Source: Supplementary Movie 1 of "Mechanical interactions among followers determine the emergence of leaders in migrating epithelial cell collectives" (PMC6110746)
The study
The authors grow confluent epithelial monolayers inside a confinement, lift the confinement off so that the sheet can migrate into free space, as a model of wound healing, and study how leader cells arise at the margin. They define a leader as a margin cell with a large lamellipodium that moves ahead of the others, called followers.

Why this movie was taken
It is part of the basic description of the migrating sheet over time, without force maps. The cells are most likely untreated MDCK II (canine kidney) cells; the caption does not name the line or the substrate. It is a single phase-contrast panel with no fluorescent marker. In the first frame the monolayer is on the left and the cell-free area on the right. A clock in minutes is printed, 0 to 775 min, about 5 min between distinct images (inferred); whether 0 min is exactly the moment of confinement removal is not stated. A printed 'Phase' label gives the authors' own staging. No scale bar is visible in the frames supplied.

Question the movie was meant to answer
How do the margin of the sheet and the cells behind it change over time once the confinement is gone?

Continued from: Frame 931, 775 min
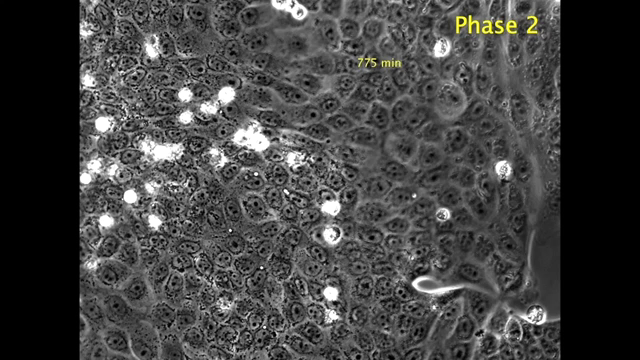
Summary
An epithelial sheet closes free space by combining actin-driven spreading at its margin with junctions that couple each cell to its neighbours, so that movement can spread backward. Here the margin starts straight (0 min). One stretch bulges from about 30 min, cells directly behind it start moving outward by 50 min, and by 75 to 120 min a cell there has become a leader with a broad lamellipodium. Between about 200 and 300 min it heads a multicellular protrusion between smooth, concave flanks, with followers moving less the deeper they lie. The leader stalls at 345 min as followers keep coming, and shoulder cells then share or take the lead (395 to 600 min). By 530 to 555 min many deep followers match the front. An opposing group of cells enters across the free space from about 540 min and meets the upper corner by about 665 min, without proven fusion. By 775 min the lower hollow is a slit and the original leader is no longer distinctive. At least seven followers divide along the way (for example at 105, 330, 435, 510 to 520, 605 and 730 min), and several others contract and stay refractile, probably dying or being extruded, all without lasting holes.

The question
The movie answers this partly. The sequence is clear: a straight margin (0 min), a local bulge (60 min), a leader (155 min), a deepening protrusion (245 to 300 min), then a broad front with several leading cells (395 to 530 min) and closure of space from both sides (540 to 775 min). Behind the margin, cells lose their bright borders early, move outward behind the bulge before the lamellipodium is unmistakable, elongate toward the leader, and move over increasing depth. The authors' Phase 1 begins at 80 min and Phase 2, defined by new leaders appearing, at 190 min; thin-edged shoulder cells appear at about that time. What selects the leader stays unresolved: the bulge starts slightly before follower motion, which starts before the clear lamellipodium, but forces are not shown and only one field is seen.

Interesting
First, leadership flickers. The original leader stalls at 345 min, recovers by 435 min, and alternates with shoulder cells until 630 min. Leading may be a reversible state, perhaps set by Rac activity or adhesion. I am confident of the alternation, not its cause. A Rac biosensor with traction imaging, or local Rac photoactivation, would test this.

Second, deep followers sometimes match or outpace the front (345, 530 to 575 min), suggesting release of crowding or crawling on cryptic lamellipodia, which contribute to collective motility of MDCK cells [PMC8784505]. My confidence is moderate, because refractile bodies can shift independently. Nuclear tracking, mosaic actin labelling and leader ablation would help.

Third, the flanks stay smooth and concave for hours, yet the lower hollow advances irregularly and ends as a slit. A contractile actin cable may yield to crawling as neighbours spread over the space. I am sure of the geometry, less so of a cable. Imaging actin and myosin, then cutting the edge by laser and measuring recoil, would test it.

